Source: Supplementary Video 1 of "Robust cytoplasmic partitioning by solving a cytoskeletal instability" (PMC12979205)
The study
The authors combine theory, frog egg extract, and live zebrafish and Drosophila embryos to study how microtubule asters organise the cytoplasm of early embryos.

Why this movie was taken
It is part of the basic description of early zebrafish embryos, untreated or treated from the one-cell stage with cytochalasin B, an actin polymerisation inhibitor used to block cleavage furrows and membrane ingression. After a title card, seven slides follow in turn: (1) microtubules and actin, treated; (2) mitochondria and actin, untreated; (3) mitochondria and actin, treated; (4) histones, microtubules and actin, untreated; (5) histones, treated; (6) plasma membrane and microtubules, untreated; (7) the same, treated. Reporters: microtubules, eGFP-Doublecortin; actin, utrophin-mCherry; mitochondria, mito-GFP; membrane, PH-Halo with a JF646 dye. The histone reporter is not specified. In slide 7 the left panel (grey) is labelled "Lipids" and the right (green) "Microtubules"; scale bar 250 µm; its last frame is stamped 73.5 min. Clocks may differ between slides.

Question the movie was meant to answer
How are these components distributed in the embryo over time, with and without cytochalasin B?

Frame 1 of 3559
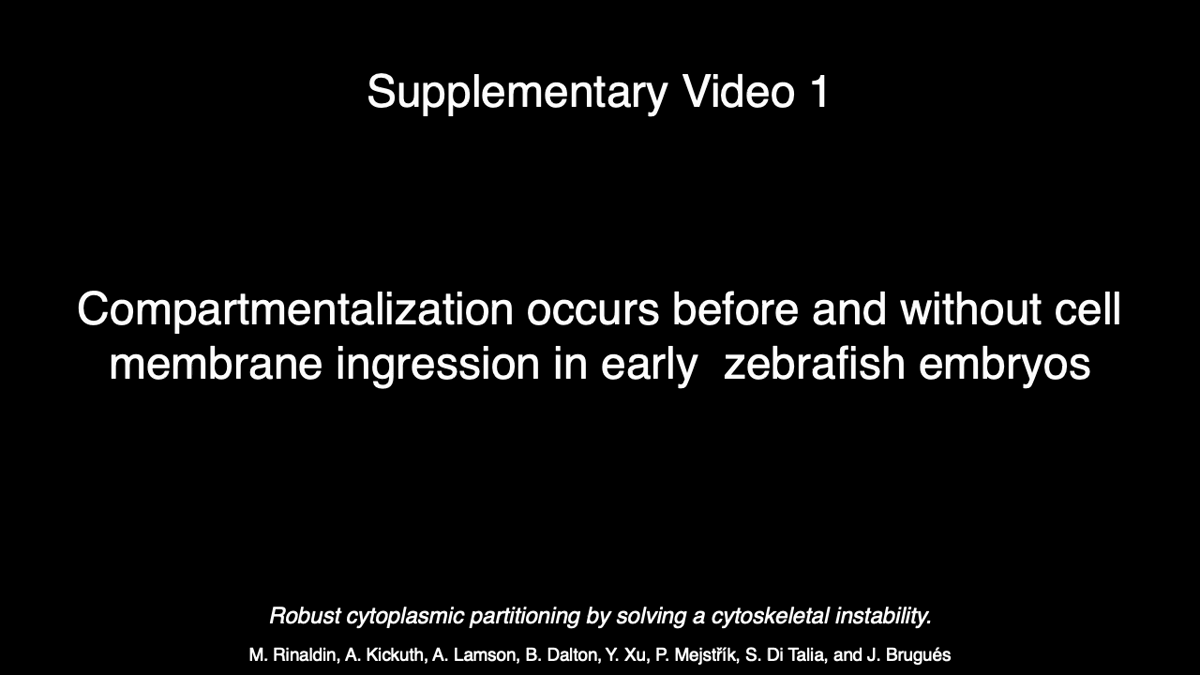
The early zebrafish embryo is a very large cell whose blastodisc, a cap of cytoplasm on the yolk, divides rapidly and nearly synchronously, about every 15 minutes at the usual culture temperature. Cleavage is incomplete at first, so early blastomeres stay connected to the yolk cell. In other work on fish and frog eggs, each spindle pole at mitotic exit nucleates a microtubule aster that grows through the cytoplasm until it meets its neighbour. Dynein pulling on asters helps move centrosomes and nuclei apart, organelles are transported along the microtubules, and the zone between asters positions the actomyosin furrow, where new membrane is added.

Asters could therefore divide the cytoplasm into compartments before membrane separates them. Cytochalasin B tests this by blocking actin assembly, and so furrow ingression, while leaving microtubules and the cell-cycle oscillator largely able to run. If mitochondria and nuclei still sort into regular territories, membrane walls are not needed for partitioning; if territories fuse or blur, they are.

No embryo is visible yet, so its stage and state cannot be judged. The title card gives only the authors' conclusion, that compartmentalization occurs "before and without" membrane ingression, which the treated and untreated embryos must now support.

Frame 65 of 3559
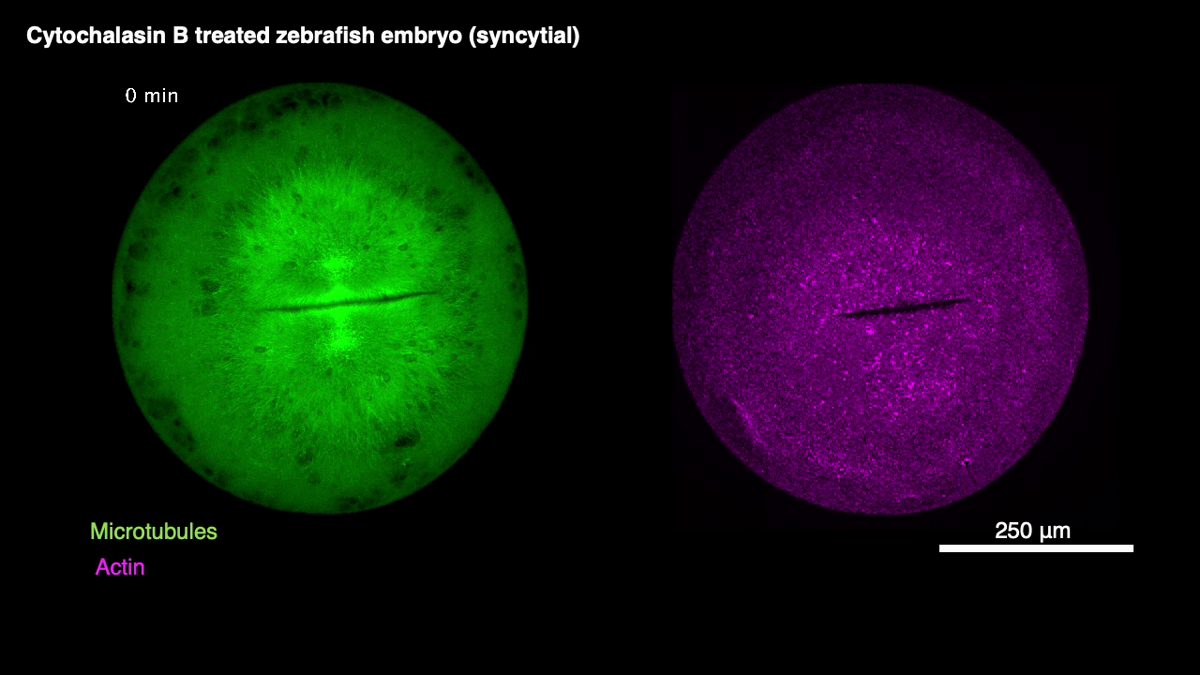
The treated embryo appears to be leaving its first mitosis, with one pair of asters growing through a still-shared cytoplasm. Doublecortin is bright at two centres about 100 µm apart, probably the separated spindle poles, and marks a bridge between them that is likely the remnant midzone. Microtubules radiate outward as a ragged fringe but have not reached the blastodisc margin, where the signal is diffuse. The dark holes are probably yolk granules or vesicles that exclude the reporter.

A narrow seam lies between the asters, where a furrow would form. Its middle part lacks both Doublecortin and utrophin, as a shallow surface groove would, but the Doublecortin-poor line is longer (about 240 µm) than the utrophin gap (about 165 µm). At its ends the seam is therefore a microtubule-poor zone under a still continuous cortex, which suggests that the asters draw the line first and the cortex opens along it. Utrophin shows scattered puncta and no band along the gap, consistent with impaired actin assembly. Cytochalasin B may not prevent all surface indentation; whether the groove deepens or relaxes will show how complete the block is.

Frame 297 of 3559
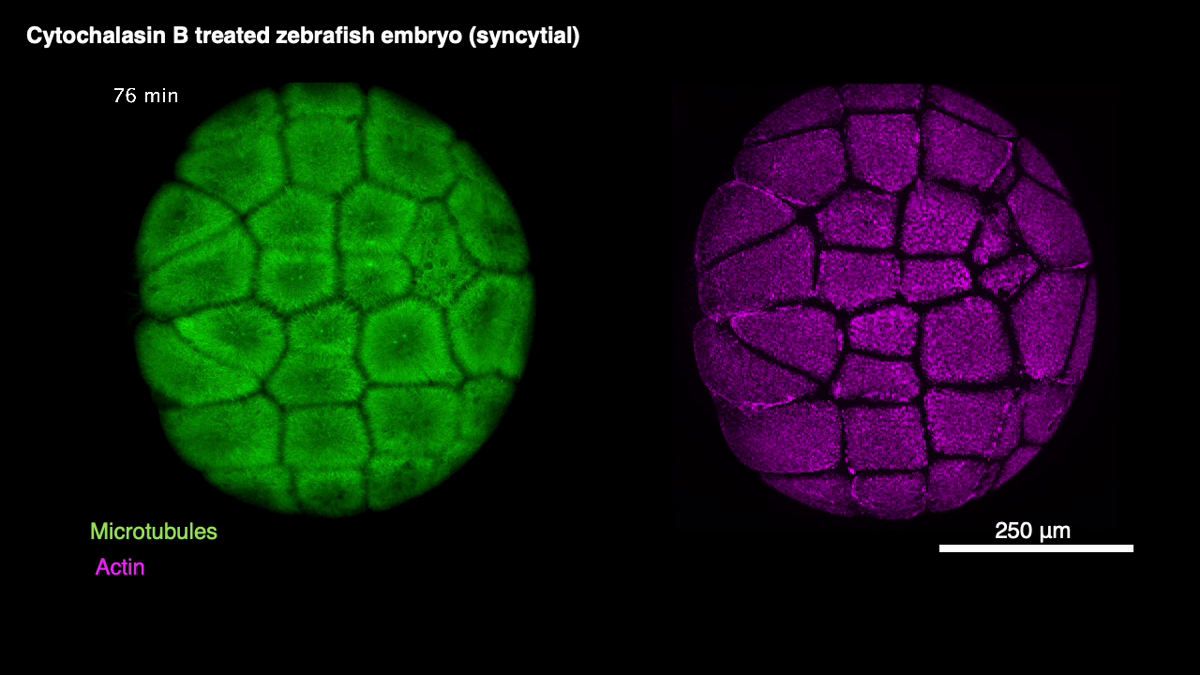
The treated embryo keeps cycling and subdividing its cytoplasm. Spindles number two at 12 min, four at 30 min, eight at 48–50 min and about sixteen at 64–66 min, so the cell-cycle oscillator and spindle assembly survive cytochalasin B, with a doubling every 16–18 min. After each mitosis asters refill the cytoplasm, giving four territories by 22–26 min, eight by 42 min and roughly 30 by 76 min.

Each round also shows an order. At 18, 36 and 54 min new Doublecortin-poor seams already separate sister asters while the utrophin cortex above them is unbroken; utrophin gaps open along the same lines about 2 min later. The asters therefore draw each boundary before the cortex opens, as the longer first seam suggested. The gaps are probably shallow grooves, and utrophin edging some outer lobes suggests residual cortical actin.

During each mitosis Doublecortin drains from the territory interiors, probably as mitotic kinase activity dismantles asters from the centre outward, but it gathers along the older boundaries and turns dark seams into bright bands. These withdraw toward the outer ends as asters regrow, much like the furrow microtubule array of normal zebrafish cleavage, which moves distally (PMC2686166). One right-hand territory is vesicle-rich and lacks a clear aster, so partitioning is not uniform.

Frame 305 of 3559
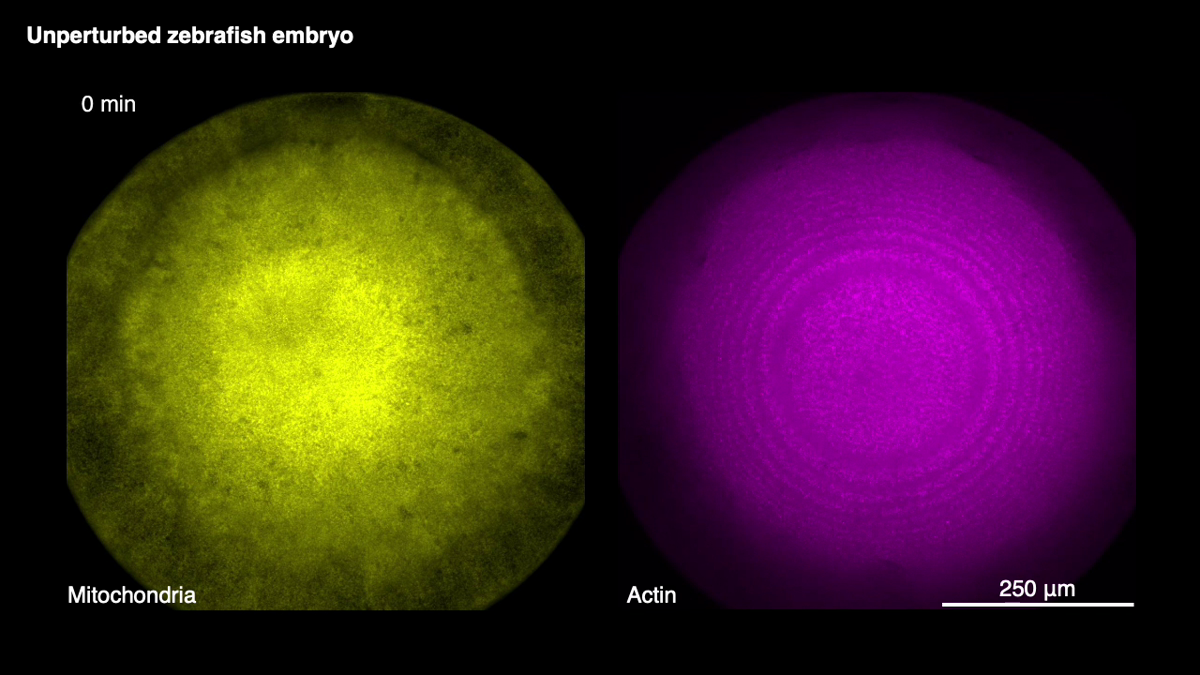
The untreated embryo begins as one continuous cytoplasm, the baseline for asking when mitochondria become partitioned. It is probably at the one-cell stage, since no furrow, seam or pair of domains crosses the blastodisc. Mito-GFP is densest in a central zone about 250 µm wide and falls off toward the margin. Mitochondria may be gathered there by microtubule transport, but a thicker dome centre would also look brighter. The slightly dimmer patch within this zone could be where a nucleus or spindle excludes them, which cannot be confirmed without a histone or tubulin marker.

Utrophin forms a dome-wide signal with concentric rings but no contractile band. Other work describes circumferential actin arcs in the early zebrafish cortex, yet these rings tighten outward as they would if successive optical sections cut a curved cortex, so I would not call them arcs. Nothing has moved at 0 min, so this slide does not yet test the treated embryo's partitioning.

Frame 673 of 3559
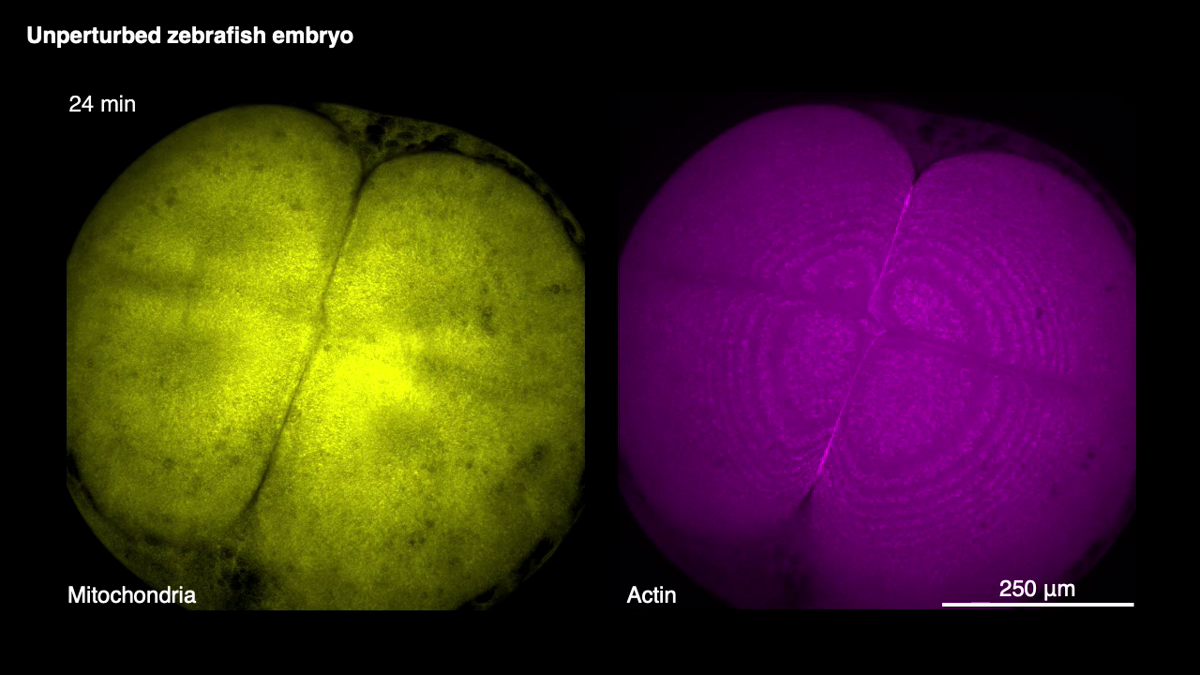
The untreated embryo completes its first cleavage and starts its second, and the mitochondria separate before the furrow is obvious. At 4 min a mitochondria-poor stripe crosses the dome centre while the utrophin pattern is only faintly kinked. Probably the two asters carry or hold mitochondria on either side of their meeting zone, although an early shallow groove could also dim the stripe.

By 6 min a shallow groove crosses the utrophin signal too. Actin gathers on one side of it at 8 min, beaded rows line both its edges by 10 min, and by 14–16 min these have converged as the furrow walls come together, leaving two rounded blastomeres. Actomyosin contraction and adhesion probably drive this closure. Furrow actin thus assembles about 4–6 min after the mitochondrial stripe appears.

By 22 min a perpendicular stripe marks each blastomere, clearer on the left by 24 min, with matching shallow grooves in utrophin. Dim mitochondrial patches flank the stripes, which fits my earlier guess of nuclei or aster centres excluding mitochondria. The rings now nest within each new lobe, supporting their reading as optical contours.

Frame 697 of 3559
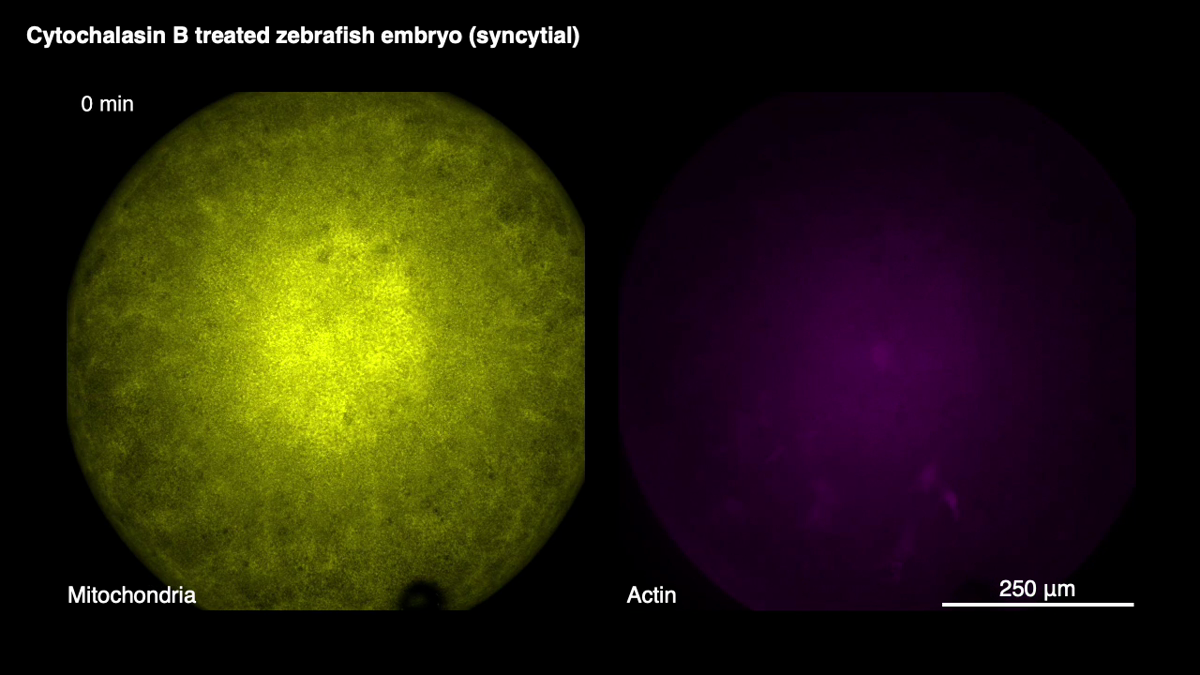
This treated embryo starts with its mitochondria in a single domain, so any later partitioning can be followed from an undivided cytoplasm. It is probably still at the one-cell stage, since no mitochondria-poor stripe or furrow crosses the blastodisc. Mito-GFP is densest in a central zone about 200–250 µm wide, much like the untreated embryo at 0 min. An intact actin network therefore may not be necessary to keep mitochondria central, although they may have gathered before the drug acted, and a thicker dome centre would again look brighter. The periphery is patchy, perhaps where yolk granules or vesicles displace mitochondria.

Utrophin shows none of the beaded, ringed cortical texture of the untreated embryo, only a faint haze and a few patches. This cannot yet be read as cortical filaments lost to cytochalasin B: the whole signal is only about a third as strong as in the untreated slide, whereas reporter released from filaments should stay in the cytoplasm as a diffuse glow. Low expression, so early in development, or a different display range explains it at least as well. A faint central spot about 25 µm across could be residual actin at the dome top or reporter near the nucleus; this frame cannot distinguish them.

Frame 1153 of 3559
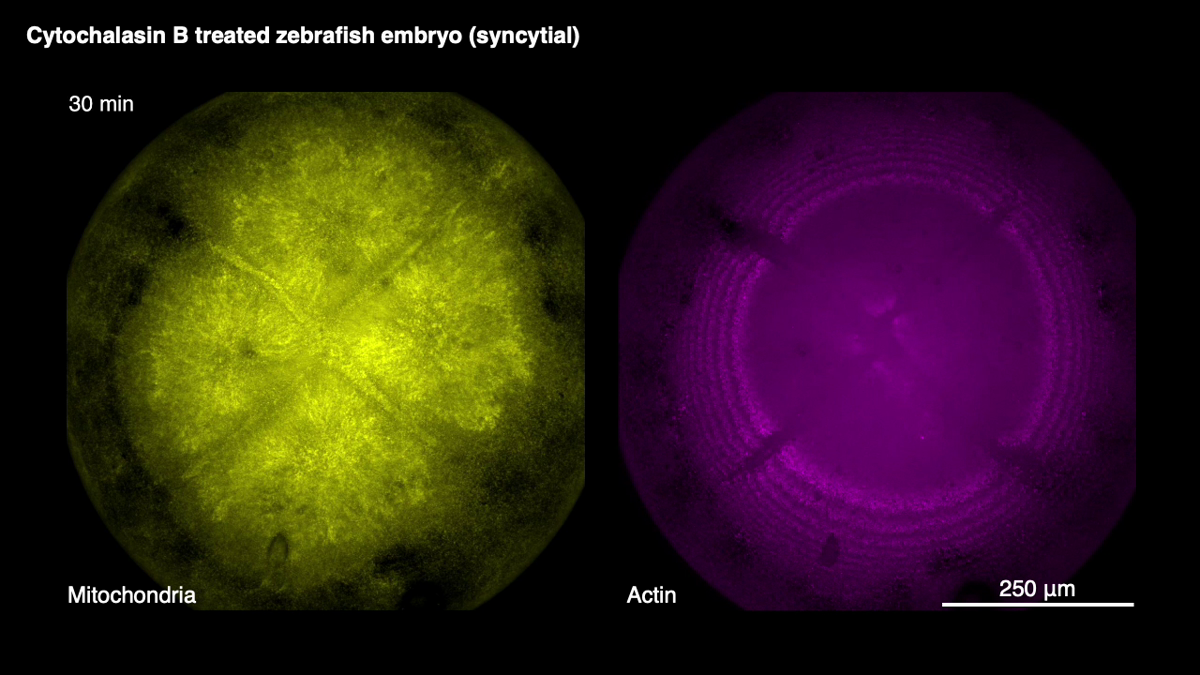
The treated embryo sorts its mitochondria into two and then four territories without the cytoplasm pinching into separate blastomeres. By 4 min the central mitochondria take on a radial, streaky texture, and they then spread into a domain about 500 µm across, probably carried along growing asters; in frog egg extract mitochondria do move outward together with separating asters (PMC7759381). A short seam appears at 8 min and lengthens by 14 min; by 28–30 min a perpendicular one completes a cross. Mitochondria fan outward in each quadrant, as expected if each holds at least one aster. A thin mitochondria-containing line persists within part of the first seam, so that boundary is not simply an empty cleft.

Utrophin more than doubles in brightness over this interval, and cortical rings emerge from about 10 min. A rise under continued drug fits reporter accumulating on a cortex that kept some filaments, as I suspected from its faint start. Four marginal notches match the seam ends by 30–32 min, suggesting shallow grooves, yet the seams gain no beaded furrow walls like the untreated embryo's, only faint patches near their crossing. Deep ingression therefore seems unnecessary for this sorting, though some indentation remains.

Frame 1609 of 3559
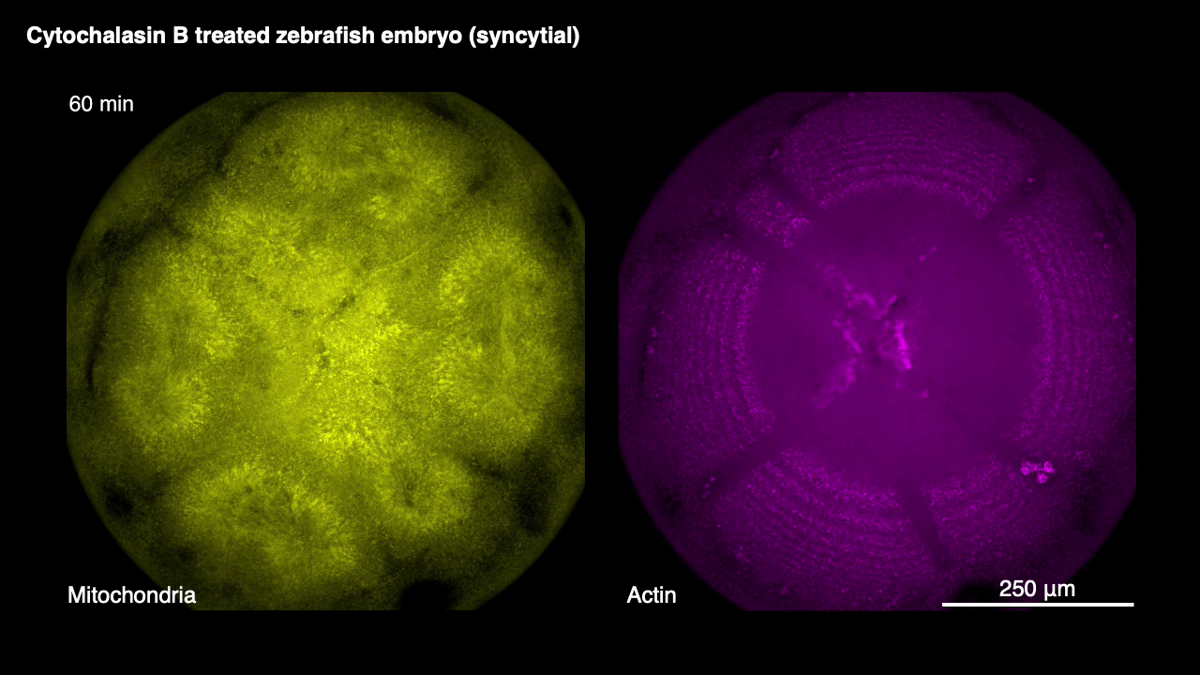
The treated embryo partitions its mitochondria in pulses that probably follow the cell cycle. The four territories sharpen and bulge at 34–40 min, then their seams blur by 44 min. New seams form at 48–54 min, splitting the lower quadrant and bringing the total to about seven or eight. By 60 min most seams fade again and the inner territories look nearly continuous. Each boundary probably stays sharp only while interphase asters meet and weakens when mitosis dismantles them.

During the blurred phases, mitochondria form radial halos around pale, often elongated cores. These are probably spindle or separating-aster regions that exclude mitochondria, though microtubules are not shown here.

The cortex pulses too, about every 16 min, but ahead of the mitochondria. The marginal notches are deep at 34–36 min, shallow at 40–42 min, deep again by 46–50 min and shallow at 56–58 min, so they reopen while the mitochondrial seams are still at their faintest. The new lower notch appears at 46 min, just before a mitochondrial seam shows there. Residual cortical contractility probably cycles, and mitochondrial sorting lags behind indentation here. Utrophin builds from the faint central patches into bright, broken clumps along the old seams, so actin assembly is impaired, not abolished, without forming continuous furrow walls.

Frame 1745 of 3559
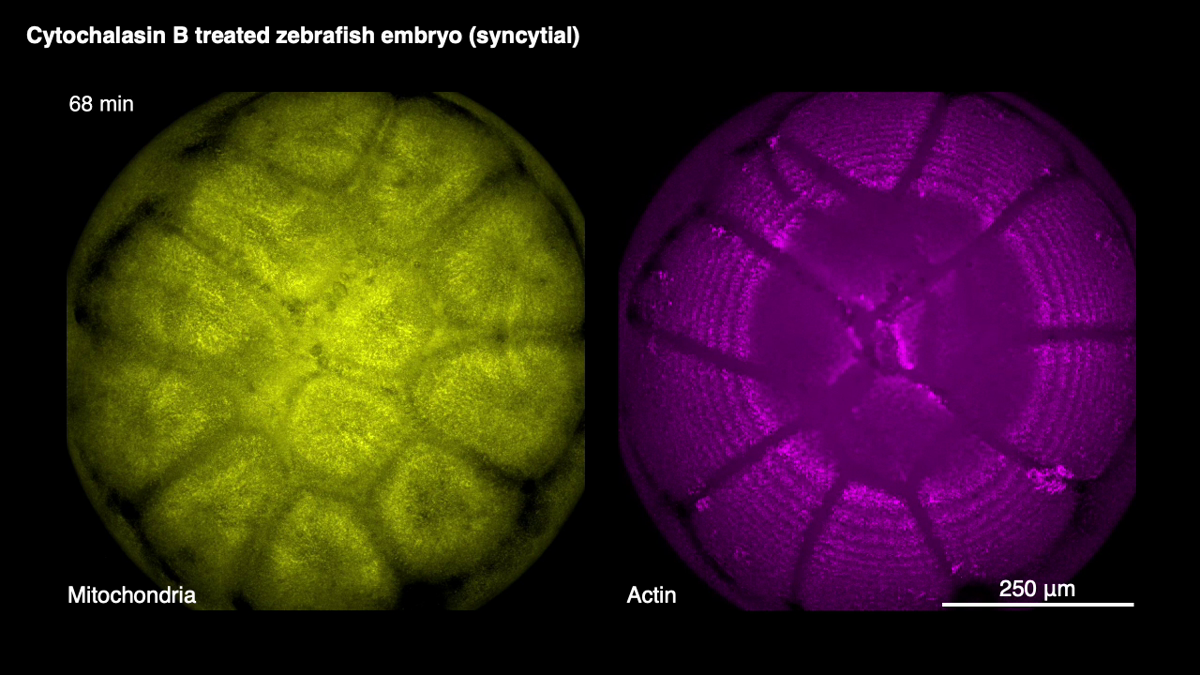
The treated embryo divides its mitochondria into smaller territories again, about 16 minutes after the previous set of seams formed. The elongated pale cores at the margin resolve into pairs: the left, right and lower-left halos each give two domains by 64–68 min. This supports my reading of them as spindles or separating asters. The new asters probably carry mitochondria inward and leave a depleted zone where neighbours meet, making about a dozen rounded territories. Marginal domains sharpen first, while central ones remain partly joined.

The cortex again moves first: the notches in utrophin rise from about five at 60 min to nine at 62 min and ten at 64 min, whereas most mitochondrial seams at those places sharpen only at 64–68 min. At the margin, then, sorting does not precede indentation. Dark lines also return along the oldest seams, some edged by actin clumps, so shallow grooves probably reopen at earlier sites. However, much of the lower-central territory's outline has no matching utrophin groove, suggesting that its boundary does not need a deep furrow.

